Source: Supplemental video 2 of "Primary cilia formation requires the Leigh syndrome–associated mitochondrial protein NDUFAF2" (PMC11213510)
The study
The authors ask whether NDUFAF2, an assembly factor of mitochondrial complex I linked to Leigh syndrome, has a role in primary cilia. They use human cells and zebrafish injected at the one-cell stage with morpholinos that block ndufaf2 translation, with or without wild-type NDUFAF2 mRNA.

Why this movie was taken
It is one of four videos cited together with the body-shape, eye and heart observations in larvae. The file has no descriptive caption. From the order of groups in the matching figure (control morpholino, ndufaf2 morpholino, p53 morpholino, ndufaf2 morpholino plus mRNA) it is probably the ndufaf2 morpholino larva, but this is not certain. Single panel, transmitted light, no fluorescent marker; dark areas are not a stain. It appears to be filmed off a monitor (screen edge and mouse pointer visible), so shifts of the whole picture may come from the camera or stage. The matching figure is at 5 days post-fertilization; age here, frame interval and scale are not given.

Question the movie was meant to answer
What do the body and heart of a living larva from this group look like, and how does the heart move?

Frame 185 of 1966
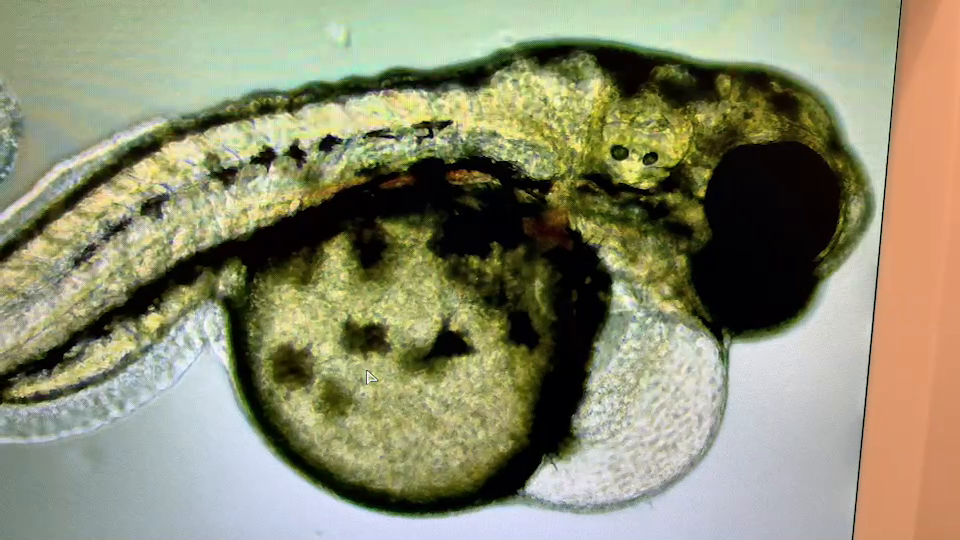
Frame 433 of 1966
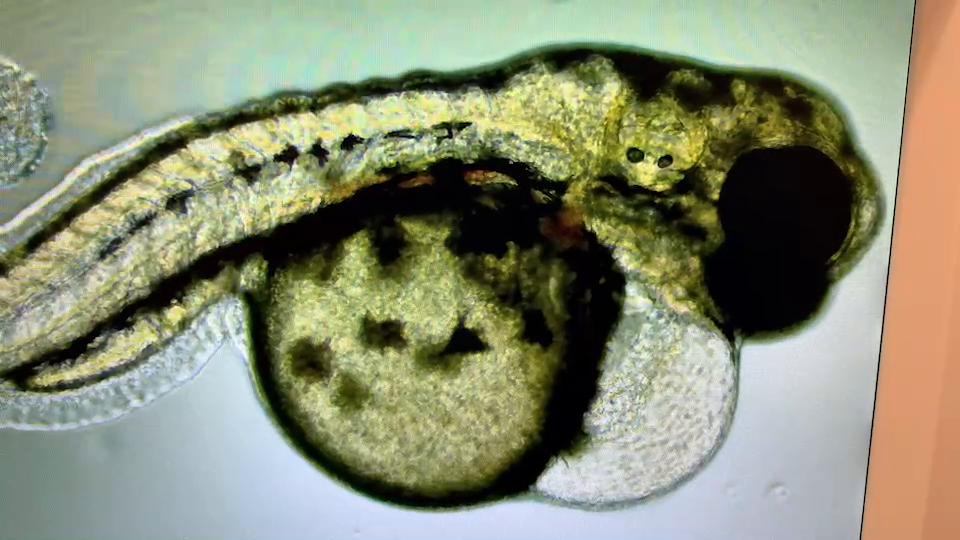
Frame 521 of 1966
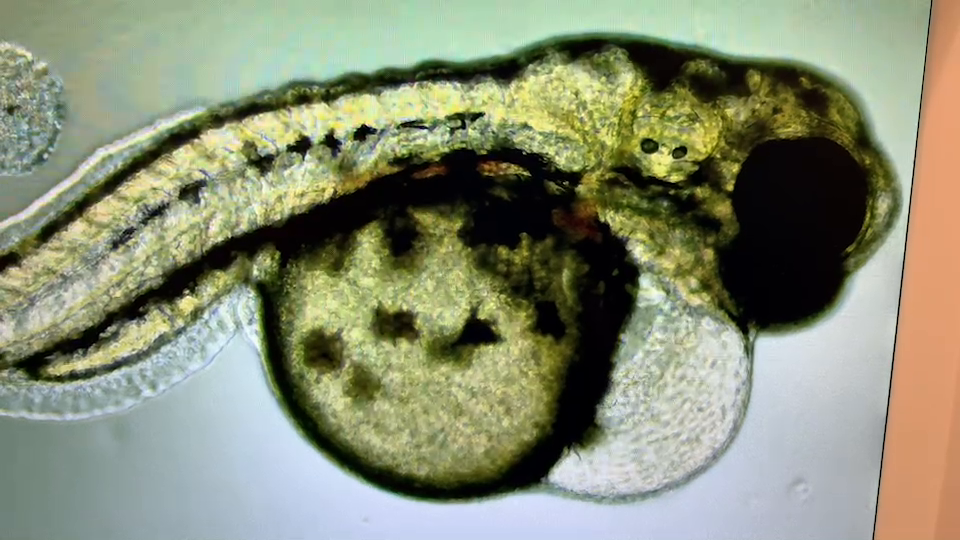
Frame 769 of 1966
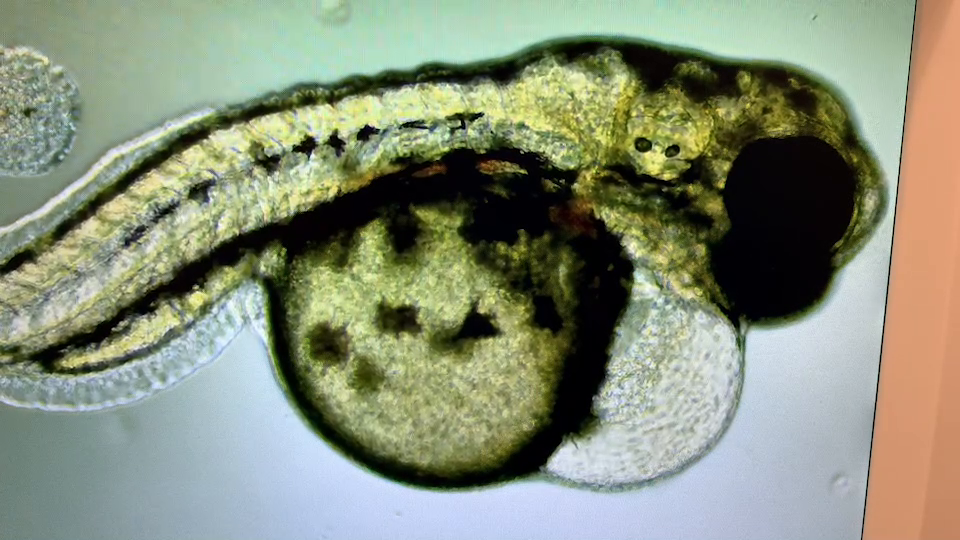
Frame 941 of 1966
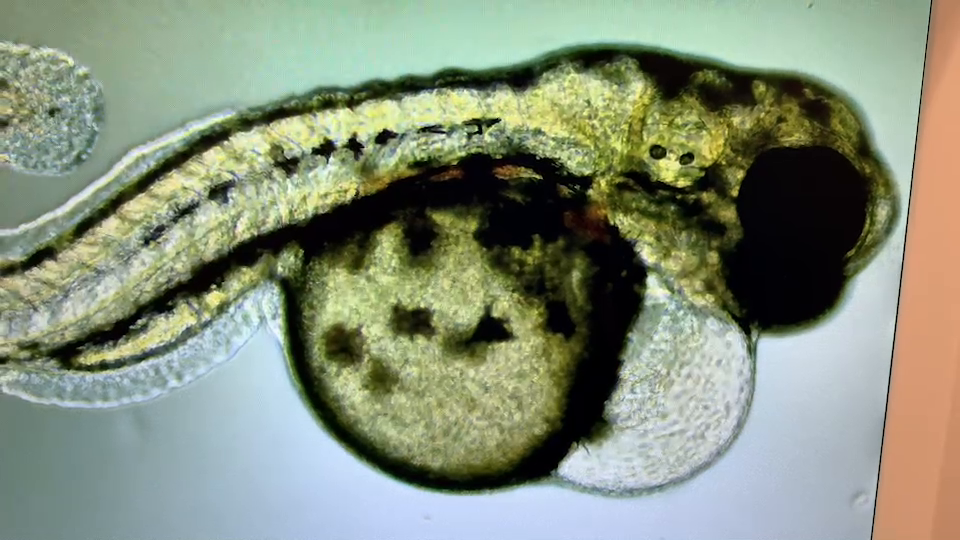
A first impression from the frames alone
The already slow heart slows further through the recording. The notes list beats at 68 and later 72 frames but do not treat the change as a trend. Averaging many beats reduces the 4-frame timing error. The mean interval is about 67.5 frames (37 to 577, eight cycles), 70.5 (577 to 1141, eight cycles with one masked by a twitch), 73.6 (1141 to 1509, five cycles) and about 74.7 (1509 to 1733, assuming one beat hidden by the bout). That is roughly a 10 percent lengthening before the single long pause. Pacemaker rate depends on temperature and energy state. Warming by the lamp should speed the heart, so progressive slowing could mean failing energy supply, low oxygen, cooling or an anesthetic taking effect. A variable phone frame rate could mimic it.

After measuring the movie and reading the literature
A slow heart drifts slower; others drift too
In one probable ndufaf2-depleted zebrafish larva, whose heart already beats about five times more slowly than in the paper's three other filmed larvae, the beat interval grows by about 8-10% during the recording; two of those other larvae also slow, by smaller amounts, so shared filming conditions may explain part or all of it, and the cause is untested.

What could not be tested comes first: there are no timestamps, no temperature, oxygen or anesthetic records, and one larva per group. The cause is therefore open.

What is seen: in 1 of 1 probable ndufaf2 MO1 larva the heart is a thin grainy strip across a swollen pericardial sac, twitching as a whole and then resting. At an assumed 30 frames/s it beats about 27 times a minute, against roughly 119-148 in the three other movies. That severe bradycardia is the dominant fact, and the paper gives no rate.

The claim that it slows further holds. After local registration, three timing methods agree: over 21 consecutive intervals before the body bout, the interval rises from about 67 to 72-73 frames, 8-10%. A constant rhythm with jitter matched this in 1 of 20,000 simulations. Against a simple ramp: the first 700 frames alone show no significant slope, the next 800 do, and split at the twitch near frame 837 neither part is significant. Nor does it run down: after the bout come an interval near 73, one 118-frame pause, and 71.

The other larvae decide how special this is. Two of three also slow, by 2.6% and 4.8%, falling in 5 of 5 and 4 of 4 separate windows, while an injected constant rhythm stays constant. Their spectral peaks are weak: no Video 3 window passed my first filter. The third, the probable control, does not slow but is readable for about 700 frames, a stretch in which the main movie shows no significant slowing either. So slowing is not unique, and the clean control is uninformative. Videos 3 and 4 may be MO2 and rescue larvae.

Shared cooling from 28 C or deepening anesthesia is the simplest inference (about 55%); zebrafish heart rate follows temperature (PMC11329223). Two measurements go against it as the whole story: the percent slope here is steeper, -9.0 per 1000 frames against -2.1 and -3.4, and contractions shorten slightly, which cooling or a stretched timebase should not do. The shortening is threshold-dependent. In absolute beats per minute the fall here is the smallest of the three.

Mitochondrial bradycardia is known: complex I Ndufs4 mice have slow hearts with sinus pauses (PMC10215409), and dlst-mutant zebrafish slow over days (PMC4335124). What remains is one unquantified case. Observation confirmed; the energy-failure explanation cannot be decided. Time-stamped, temperature-logged recordings of all groups would settle it.

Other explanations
1. Larva-specific failing energy supply or low oxygen, about 25%, untested. FOR: steepest percent slope of 4 movies; shorter contractions; later pause; complex I loss in Ndufs4 mice gives sinus bradycardia and pauses (PMC10215409); severe hypoxia stops 5 dpf hearts (PMC11413934). AGAINST: 2 of 3 others slow too; no run-down after frame 1509; one animal; in beats/min the fall here (about 2.4) is smaller than in Videos 3 (3.2) and 4 (6.7).
2. Phone timebase change, about 12%. FOR: no timestamps. AGAINST: a 10% stretch should lengthen contractions to about 19 frames, but they fell to about 15. That measure is threshold-dependent and sampled every 4 frames, and drift can differ per file, so not excluded.
3. Body twitches or vagal response, about 8%. FOR: twitches near 677, 837, 1170; larger intervals mostly follow 837; neither side alone is clearly sloped. AGAINST: smooth curve fits better than one break.
4. Hidden faster atrium: none seen between beats in phase-locked maps; a chamber out of view is not excluded.
5. Timing noise: 1 of 20,000 simulations.

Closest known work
Nearest, opened: PMC10215409, complex I Ndufs4-null Leigh mice, 384.5 vs 580 beats/min with sinus pauses and AV block. Same: complex I loss, slow heart, pauses. Differs: mouse, other subunit, ECG, no drift over a minute. Opened: PMC4335124, zebrafish mitochondrial dlst mutants, 81 vs 143 beats/min at 72 hpf, 68 vs 163 at 120 hpf. Same: mitochondrial gene, fish, slow heart that slows further. Differs: over days, milder. Opened: PMC11413934 (hypoxic cardiac arrest in 5 dpf larvae), PMC11329223 (temperature sets heart rate), PMC13604212 (lower cardiac output under MS-222). Left as new: one unquantified case of severe bradycardia with an 8-10% drift in a probable ndufaf2 morphant; no ndufaf2-morphant heart rate found in the searches.

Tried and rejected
Whole-image registration mixed yolk motion into the heart signal; replaced. Spectrum of the main movie too coarse. Timestamps: source file not available. Video 1 after about frame 700 unreadable. Beat inside the bout sought, not identified. Faster atrium sought, not seen. Aliasing of the other hearts by 4-frame sampling cannot be formally excluded, but 119-148 beats/min is physiological. My first draft called the other movies' peaks clean and gave the simulation count wrongly; corrected here (1 of 20,000).

